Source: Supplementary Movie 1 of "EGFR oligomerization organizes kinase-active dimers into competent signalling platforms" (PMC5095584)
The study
The authors use single-molecule fluorescence imaging, FRET, simulations and biochemistry to study how epidermal growth factor receptors (EGFR) are arranged at the surface of CHO (hamster ovary) cells.

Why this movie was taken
It shows receptors on live cells without added EGF. CHO cells stably expressing about 100,000 wild-type EGFR per cell were treated at 37 °C with 4 nM anti-EGFR Affibody, which binds the receptor without activating it, carrying the red dye CF640R. Top panel, labelled CF640R: enlarged, pixelated camera view, brighter orange meaning more dye signal. A yellow box, white circles and, in some frames, a green line are overlaid; they appear to mark the followed spot, other detected spots and the track, but are not explained. Bottom panel: counts against time, with a vertical line apparently marking the current time. The plot differs between first and last frames, so more than one spot may be shown. Time units, frame interval and scale are not given.

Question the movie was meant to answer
Without EGF, how do individual labelled receptor spots move, and how does their intensity behave over time?

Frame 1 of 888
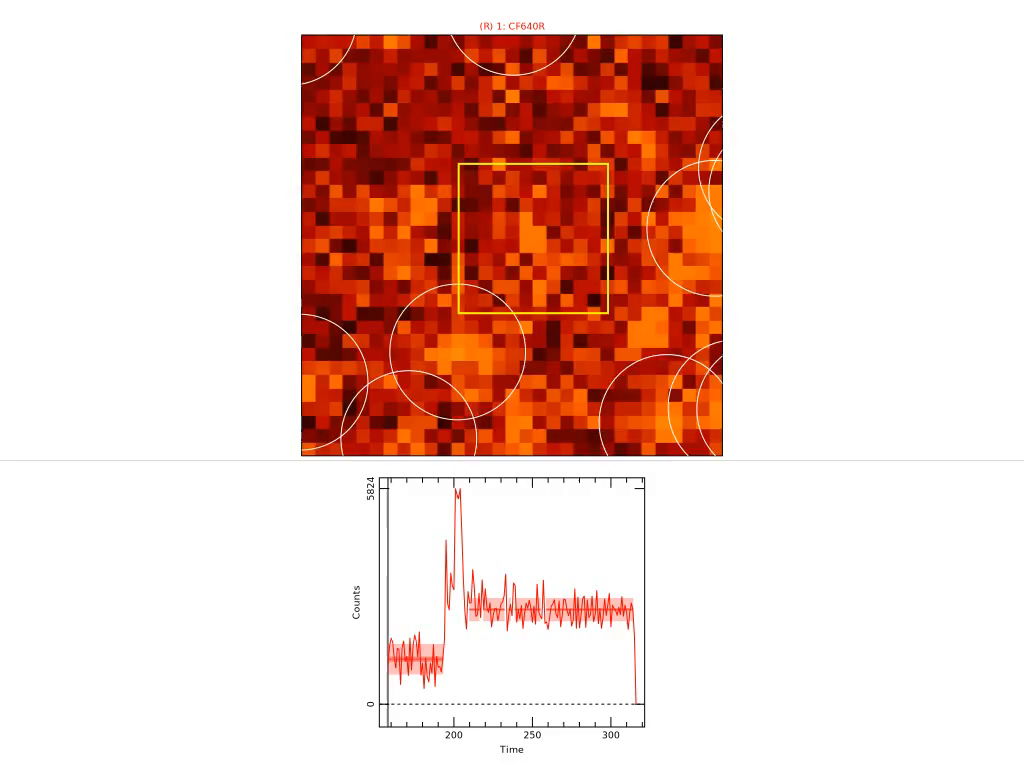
EGFR is a receptor tyrosine kinase that spans the plasma membrane once. Its outer part binds EGF and its inner part carries the kinase. Ligand normally stabilises back-to-back dimers whose kinases pair asymmetrically and switch on signalling, but other work shows that unliganded receptors can also meet and associate as they diffuse in the membrane. Here the CF640R Affibody binds the receptor without activating it, so each spot reports labelled EGFR in its resting state. Spot movement reports receptor mobility, while brightness reflects how many dyes share one diffraction-limited spot. Unlabelled partners stay invisible.

At this moment the followed receptor is dim, barely above the background inside the box, while several neighbouring spots are clearly brighter. The trace, already drawn in full, places the current time at its start, near 158, on a plateau of roughly 1,200 counts. That is probably one dye. Ahead lie a brief surge to 5,824 near time 200, a plateau about twice the first, and an abrupt fall to zero near 315. The surge could be neighbouring receptors passing through the same spot, and the doubling could mean two labelled receptors together. However, a single-step loss is also what one bleaching dye gives, so brightness alone does not prove a dimer.

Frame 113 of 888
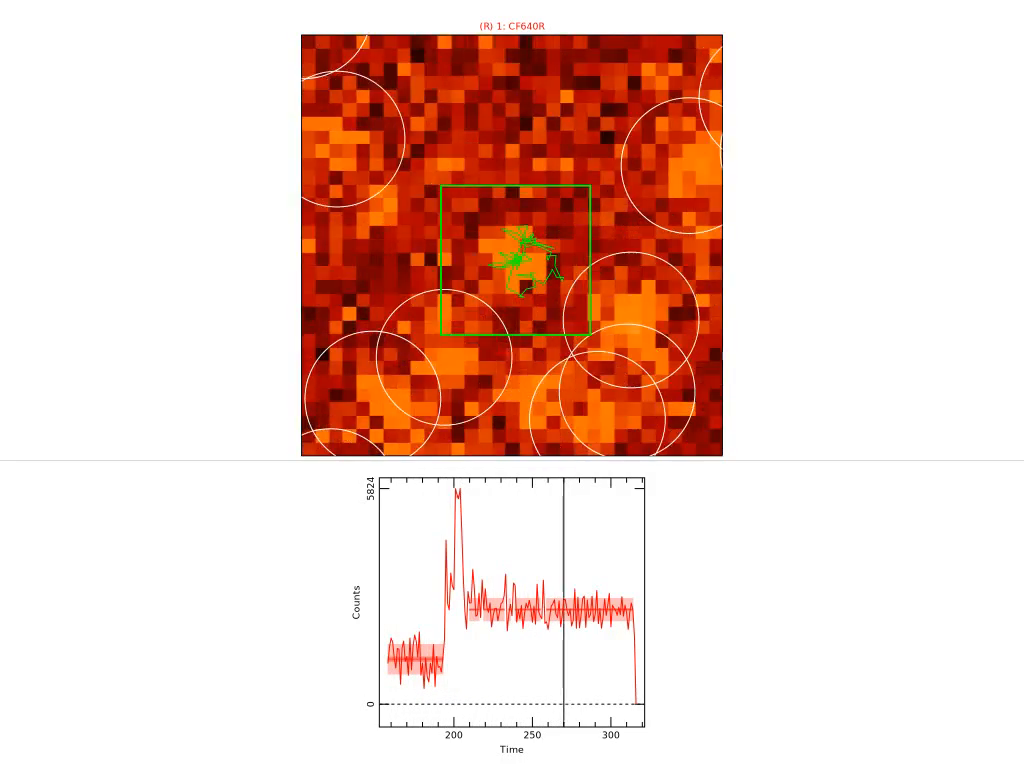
The followed EGFR began to wander near time 195, then settled while carrying about twice the dye signal. Before that, at roughly 1,200 counts, it was apparently too dim to be located in about half of the frames, and its position was filled in. Its early stillness is therefore weakly supported. During and after the surge it ranges over several camera pixels, and by time 270 it has built a second, looser tangle close to the first, at a steady 2,550 or so.

A second labelled receptor may have joined it, but no joining is seen. The nearest separate labelled receptors lay about ten camera pixels away as the signal began to rise. One of them was lost from view at time 200, just before the peak, but it would have had to cross that gap almost at once. The peak, nearly five times the first level, is too bright for one added dye and suggests several receptors briefly overlapped. Overlap also shifts the fitted centre, so part of the excursion may not be real movement.

The renewed confinement could reflect cortical actin fences, a coated pit or a slower complex. In other cells, EGFR alternates between free, confined and immobile states and gathers in coated pits even without ligand (PMC4648588). Any pairing here would be ligand-independent, but two receptors trapped within the same unresolved spot would look alike.

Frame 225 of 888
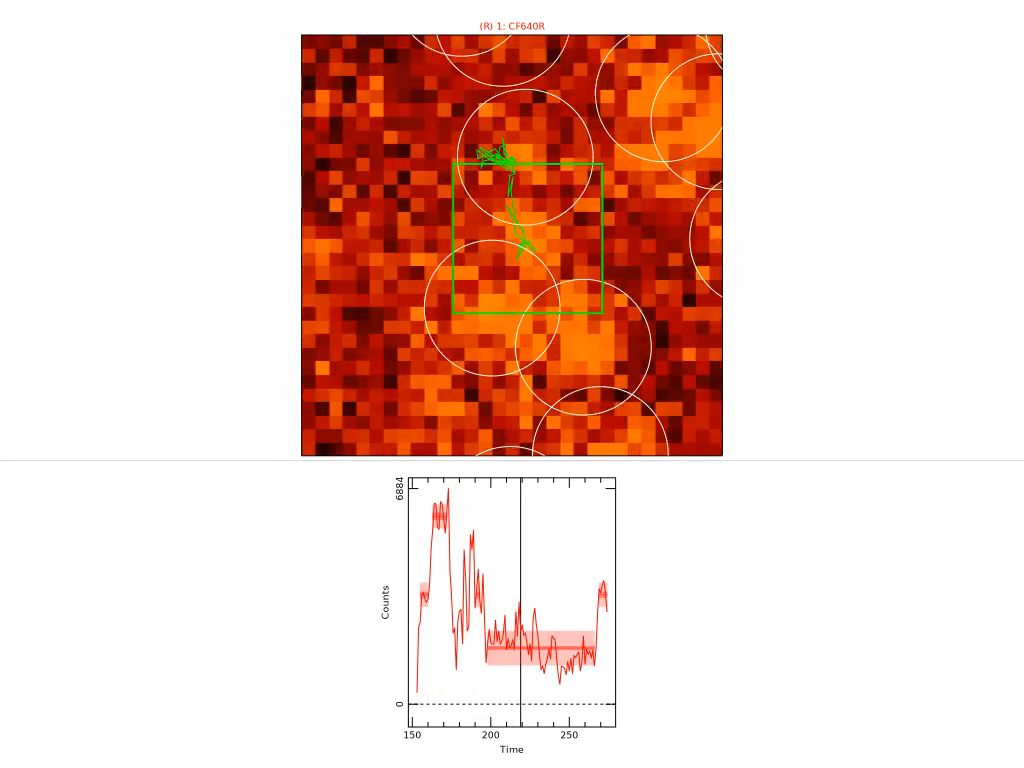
The movie now follows a second EGFR spot with its own trace, so the time resets. The first spot kept its brighter level until about time 314, and its trace then falls straight to zero. Simultaneous loss of two dyes by bleaching is unlikely, which weakens the two-receptor reading, although the spot could also have left the membrane or been lost by tracking.

The second assembly looks much less stable. It climbs from about 3,500 to 6,000 counts, drops near time 175 while still held in a tight tangle, then flickers. Between times 195 and 201 the followed position shifts by about six camera pixels toward other labelled receptors, with one frame in which it was apparently not located, and then steps back slightly to settle near a noisy 1,800. From time 209 a separate spot is detected close to the site it left. One receptor may therefore have escaped a transient cluster while another stayed, as weak, ligand-independent contacts would allow. However, crowding could also make the tracker swap receptors, and dye blinking could cause the flicker.

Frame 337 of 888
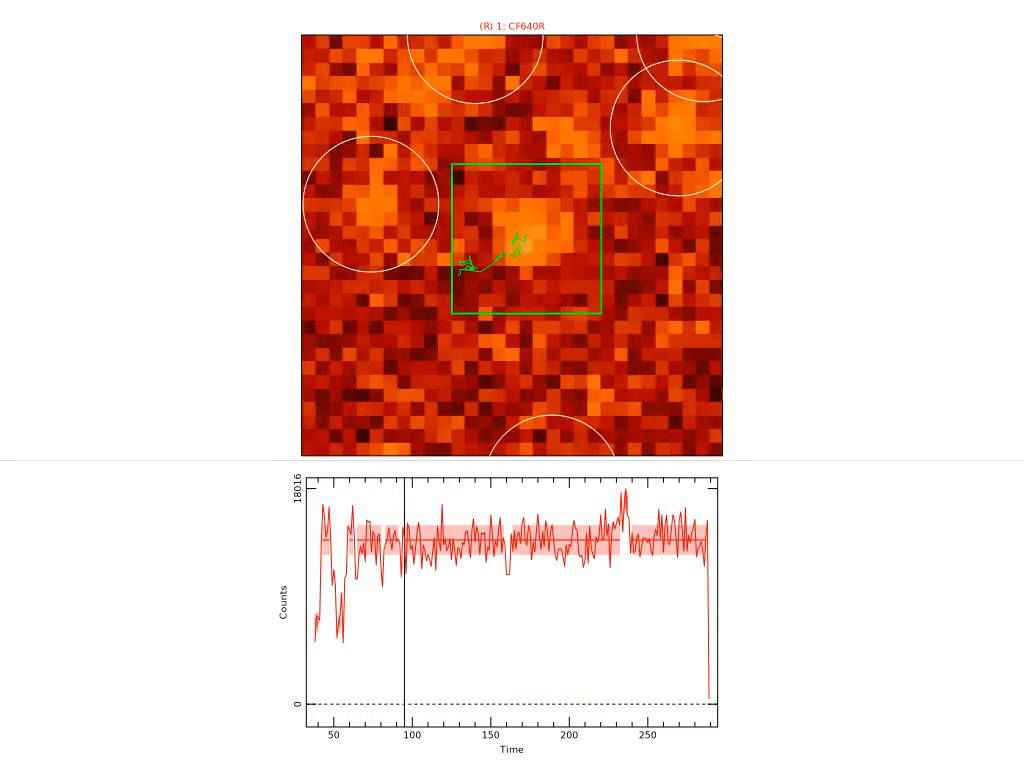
The second EGFR spot grew too faint to follow reliably. From about time 231 to 267 it was apparently not located in most frames, so its stillness beside its labelled neighbours is filled in, not observed, and much of its signal lies below the 1,800 level. The spot detected near its former site was also gone by 235. The trace doubles just before ending near time 275, but a bright neighbour about five camera pixels away could have added that signal.

The movie then moves to a third spot, whose receptors hold together better. It starts near 7,000 counts, rises to about 15,000, falls back around times 52 to 56, then keeps about 13,700. After a compact tangle it makes a run of about four camera pixels between times 65 and 77, then slows again without lasting loss of brightness. A doubled level that travels intact suggests two labelled receptors moving as one complex, after an initial brief contact. Coincidental overlap would be expected to come apart during such a run, although joint confinement or transport in one membrane structure could keep them together.

The trace ahead drops straight to zero near 289, which also fits one dye that blinked early. Levels differ tenfold between spots, probably through illumination or recording conditions, so my one-dye value for the first spot cannot be applied here.

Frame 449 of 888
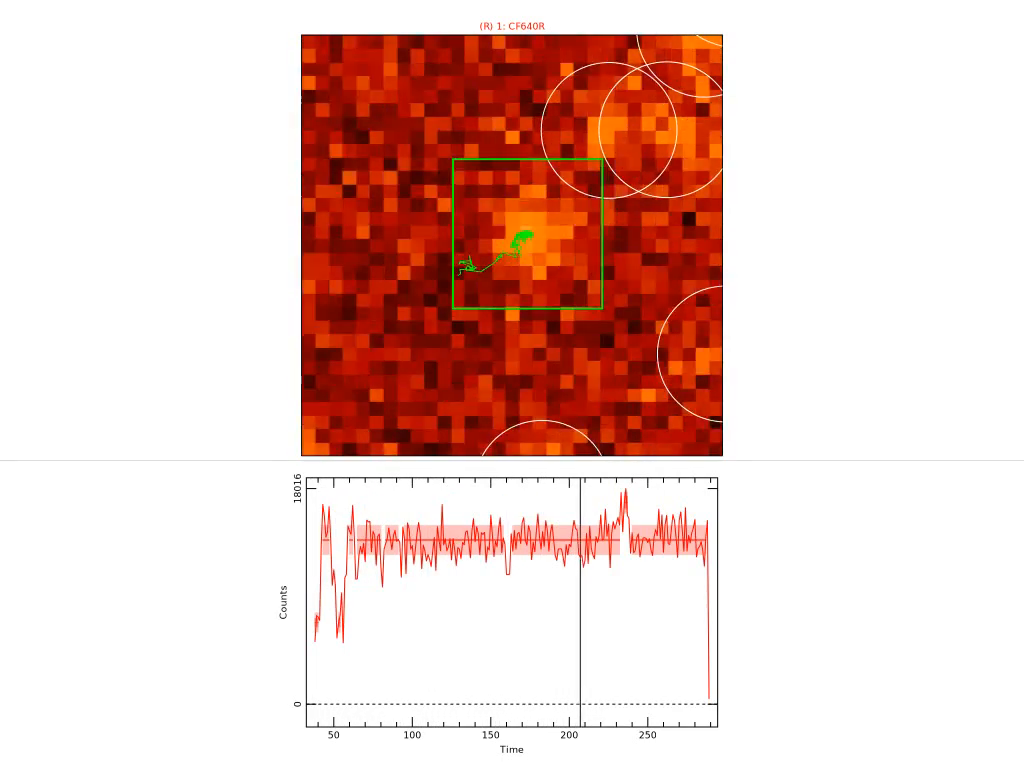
The third EGFR assembly has stayed trapped for the whole interval, from time 95 to 207. Its track has only thickened into a dense tangle one to two camera pixels across, part of which may be localisation error, and it makes no run like the earlier one. Its signal holds near 13,700 counts apart from a brief dip around time 160, with no lasting downward step.

If this is a pair, neither partner has left or bleached, so the association is long-lived without EGF. But the evidence is weaker here than during the run: two receptors held in one cortical compartment or coated pit would also stay together, and a single dye would look just as steady.

Its neighbours are less constant. One labelled receptor shifts by about a camera pixel, holds its place, then is lost between times 145 and 147, as a dye going dark or a receptor leaving the membrane would look. A bright spot appears near it only from about 139 to 143, too briefly to interpret as contact. A second spot is detected from time 159, five to six camera pixels from another neighbour, and by 191 it has come within about four. It is already apart when first seen, so the frames do not show a pair splitting, and its arrival is not resolved.

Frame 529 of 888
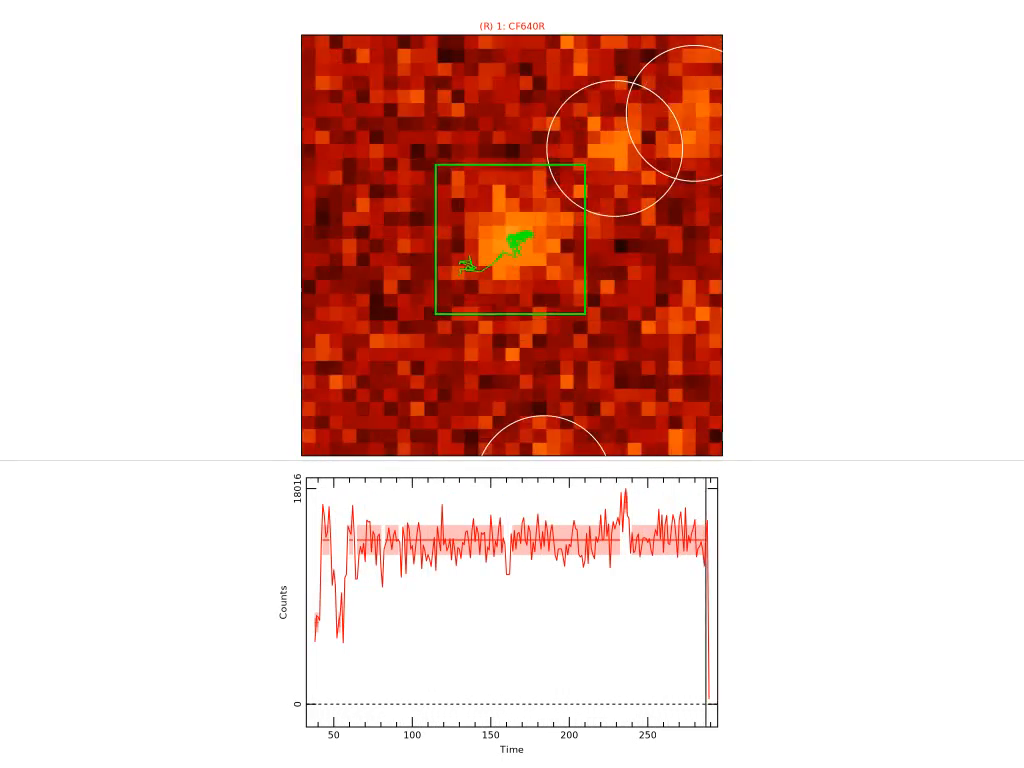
The third EGFR assembly is still trapped at time 287, with no lasting downward step since 207. Its tangle grows only slightly toward the side it came from, so the receptors explore a confined patch, probably held by cortical actin or a slow membrane structure.

The one disturbance is a signal rise to about 18,000 between times 233 and 237, back at the plateau by 239. Another labelled receptor is detected on the side the assembly came from, from 223 until 237, and is gone by 239. It appears ten time units before the rise and stays about nine camera pixels away throughout, so the frames do not show it binding, even though both end together. The rise is less than one further step of about 6,800, and may be a brief unresolved encounter, stray light or dye fluctuation.

Two overlapping neighbours slowly move from about four to six camera pixels apart, which argues against a stable complex between them. The followed spot is still bright just before its plotted loss, with no sustained half-level step to confirm two dyes.

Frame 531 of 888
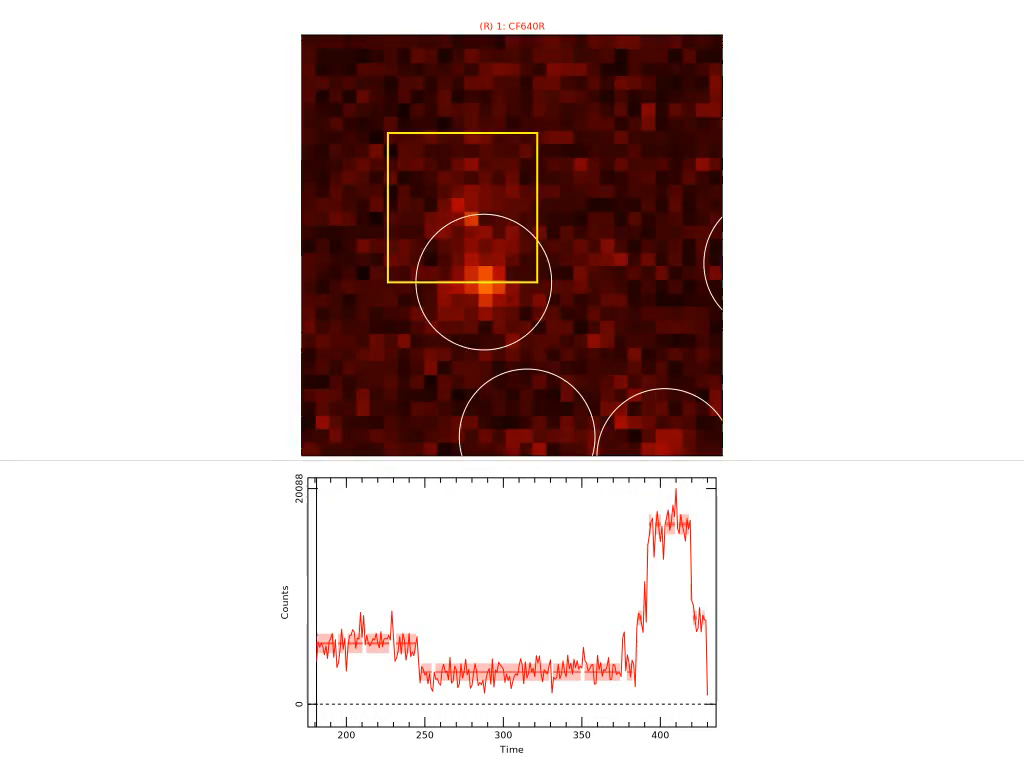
The movie now turns to a fourth EGFR spot at about time 181, so the darker surroundings reflect a new spot and display scale, not receptors lost from the membrane. The third assembly's final loss falls between these two frames, and they cannot say how it ended.

The new receptor is faint, with a much brighter labelled neighbour only five to six camera pixels away, close enough to meet by diffusion or to leak light into its measurement.

Its trace ahead offers what the third spot lacked: a level near 5,700 halves to about 3,000 around time 245 and holds for some 130 time units. That would fit two labelled receptors, with one dye bleaching or one receptor leaving; only departure should release a visible spot. The later climb to roughly 16,700 is too large for one more dye of about 3,000, so it probably needs several labelled receptors, perhaps including the bright neighbour. No track is drawn yet, so its mobility is unknown.

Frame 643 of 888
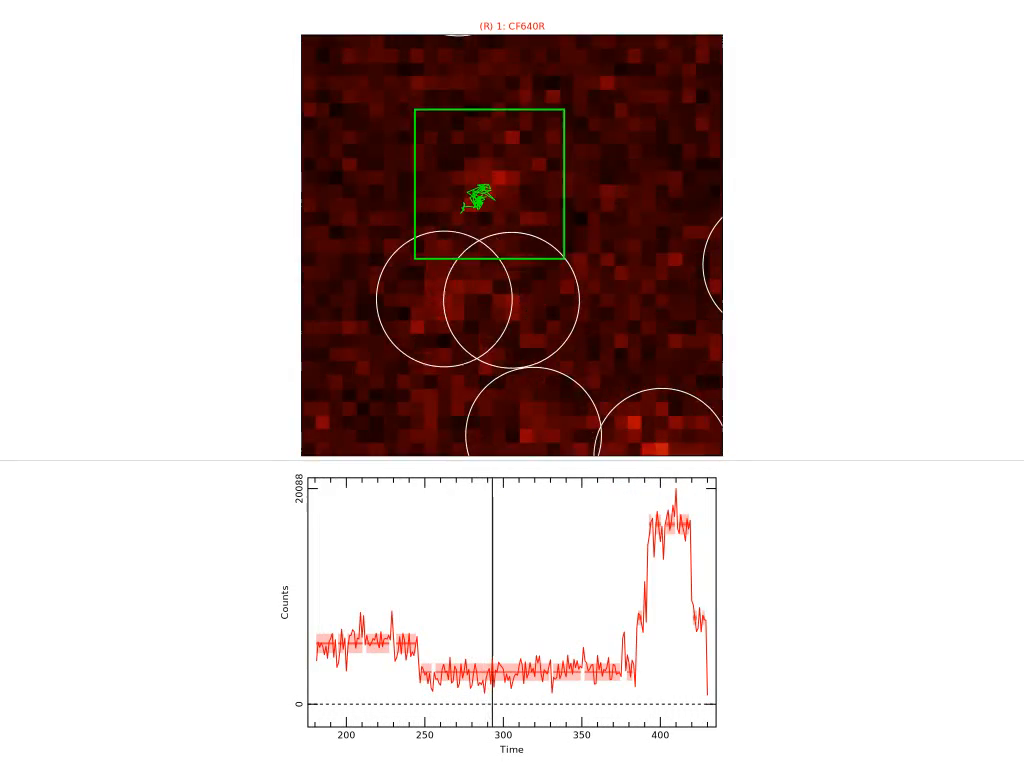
The fourth EGFR assembly lost half its signal at about time 245, falling from 5,700 to 3,000 counts, while staying in much the same small patch. The timing rules out one explanation I left open: the bright neighbour faded sharply between times 211 and 213, yet the followed signal did not fall then, so light leaking from it did not create the higher level. Two labelled receptors held together, one then losing its dye, fits best. Departure is less supported, because no new spot is detected beside it until 271, though a fast receptor could have slipped away between views. The faint spot seen near it at 275 lies close to the faint trail of detections followed from 213 to 231, so it need not be an escaped partner.

The tangle widens modestly after the step, from about two camera pixels to nearly three. Part of this is a slow shift of the receptor, about one camera pixel, so its enclosure moves or is loose. But the dimmed spot is apparently missed in more than half of the frames, and a dimmer spot is also located less precisely. The bright neighbour now looks an unlikely source for the later surge, unless it returns; two faint spots, overlapping each other nearby, are the closest visible candidates.

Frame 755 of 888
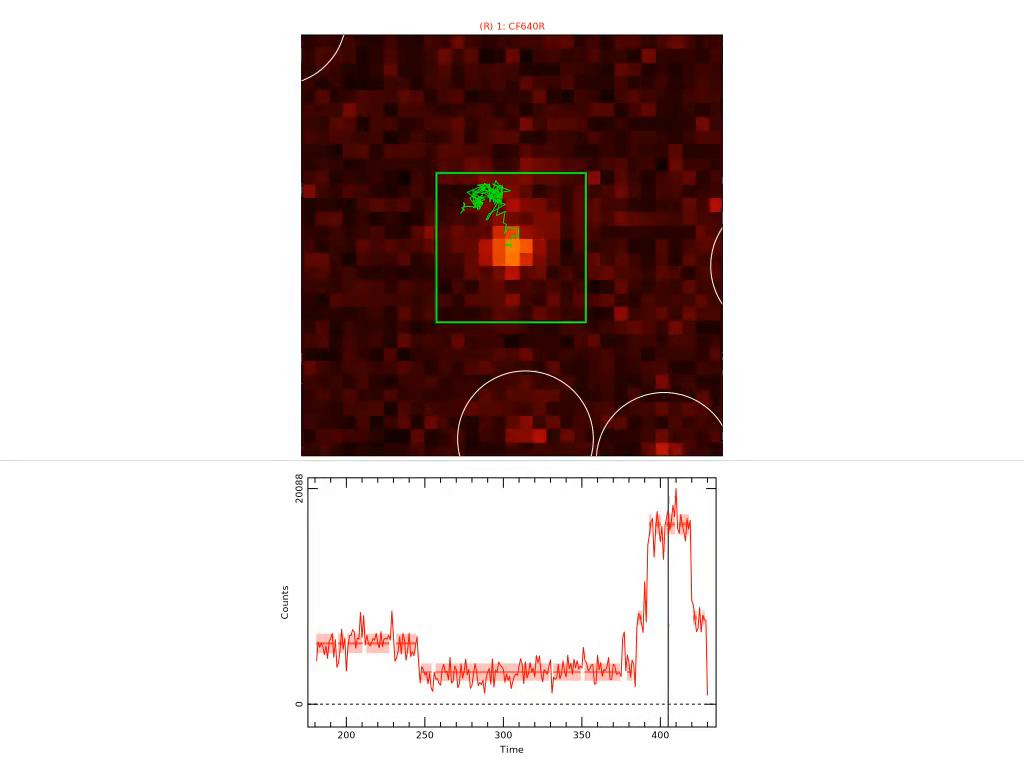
The fourth EGFR spot stayed near its patch at about 3,000 counts, and the signal surge that follows came from a different receptor. One of its two faint neighbours brightened near time 315, flickered, came within four to five camera pixels around 325 to 331, then was lost by 349, without raising the followed signal for long: proximity alone did not produce lasting association.

After a brief rise near 377, a bright spot appears at about 385, some three to four camera pixels from the resident. The signal climbs through about 8,000 to 16,700 by 393 as the bright spot settles about four camera pixels away. The followed position moves onto it. Yet a dim spot remains beside the original patch through 405, about as bright as the resident was before the surge. The resident therefore probably never left, and the tracker switched to the brighter arrival. The apparent move is then not evidence that this receptor escaped its confinement or joined a cluster.

The arrival lies near the place visited by the flickering neighbour, which could have returned or recovered from a dark state; fresh Affibody binding or newly arriving labelled receptors are also possible. Its steps of roughly 8,000 suit a source other than the 3,000-count resident. The trace's later halving near 420 would fit a transient pair among the arrivals, or one dye being lost.

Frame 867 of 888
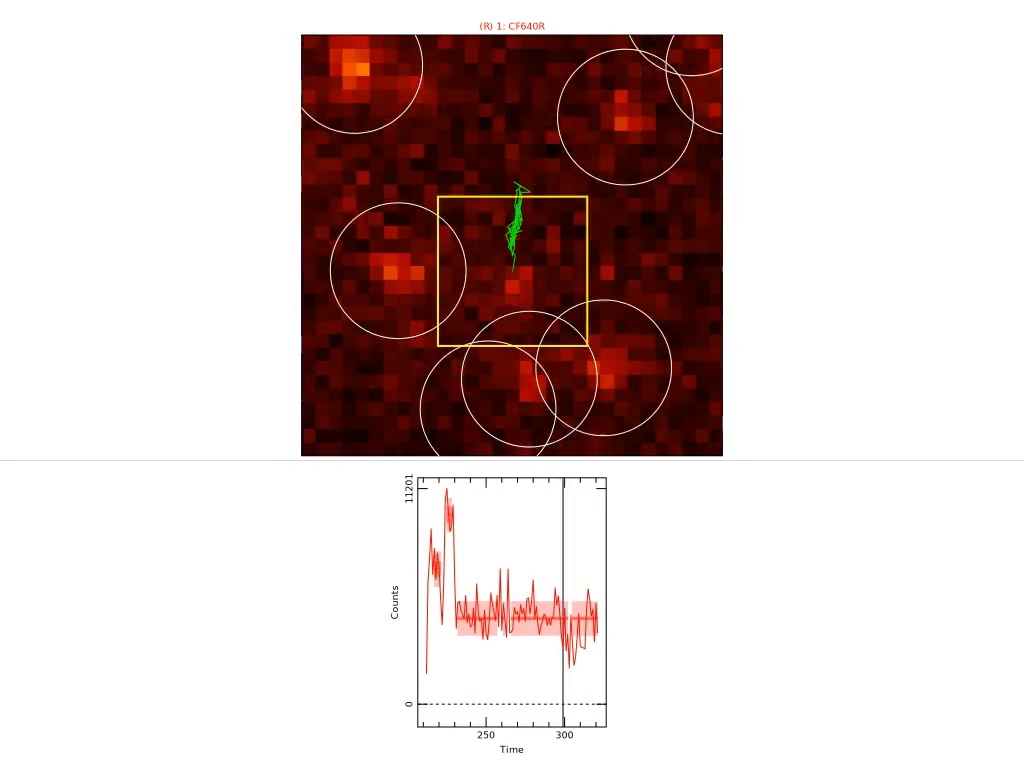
The bright receptor the tracker had moved onto halved to about 8,000 counts by time 423 without shifting. The dim spot beside the original patch was unchanged across that step, and at 429 it is detected as a separate spot as the trace collapses. This supports a resident receptor that stayed behind while the tracker followed a brighter one. Loss of one dye explains the halving at least as well as the separation of a transient pair.

A fifth EGFR spot now follows, and it moves differently. It shuttles back and forth in a strip five to six camera pixels long but barely one wide, ending beyond its earlier range by time 299. Earlier tangles were compact, so this receptor is probably guided along a corridor between cortical actin fences or along a membrane fold; cytoskeletal transport of a vesicle is less certain.

Its signal starts near 7,000 to 8,000, dips to about 4,000, jumps to 10,000 or more from 224 to 229, then settles near 4,500 from 231. During the jump its position shifts about three camera pixels along the strip and then returns. Permanent bleaching cannot explain the recovery. A labelled neighbour had approached to about eight camera pixels and was lost from view by 225, so a brief ligand-independent encounter is possible, but no contact is resolved and blinking could mimic it. Labelled neighbours near the far end remain separate, so the approach shows no binding.

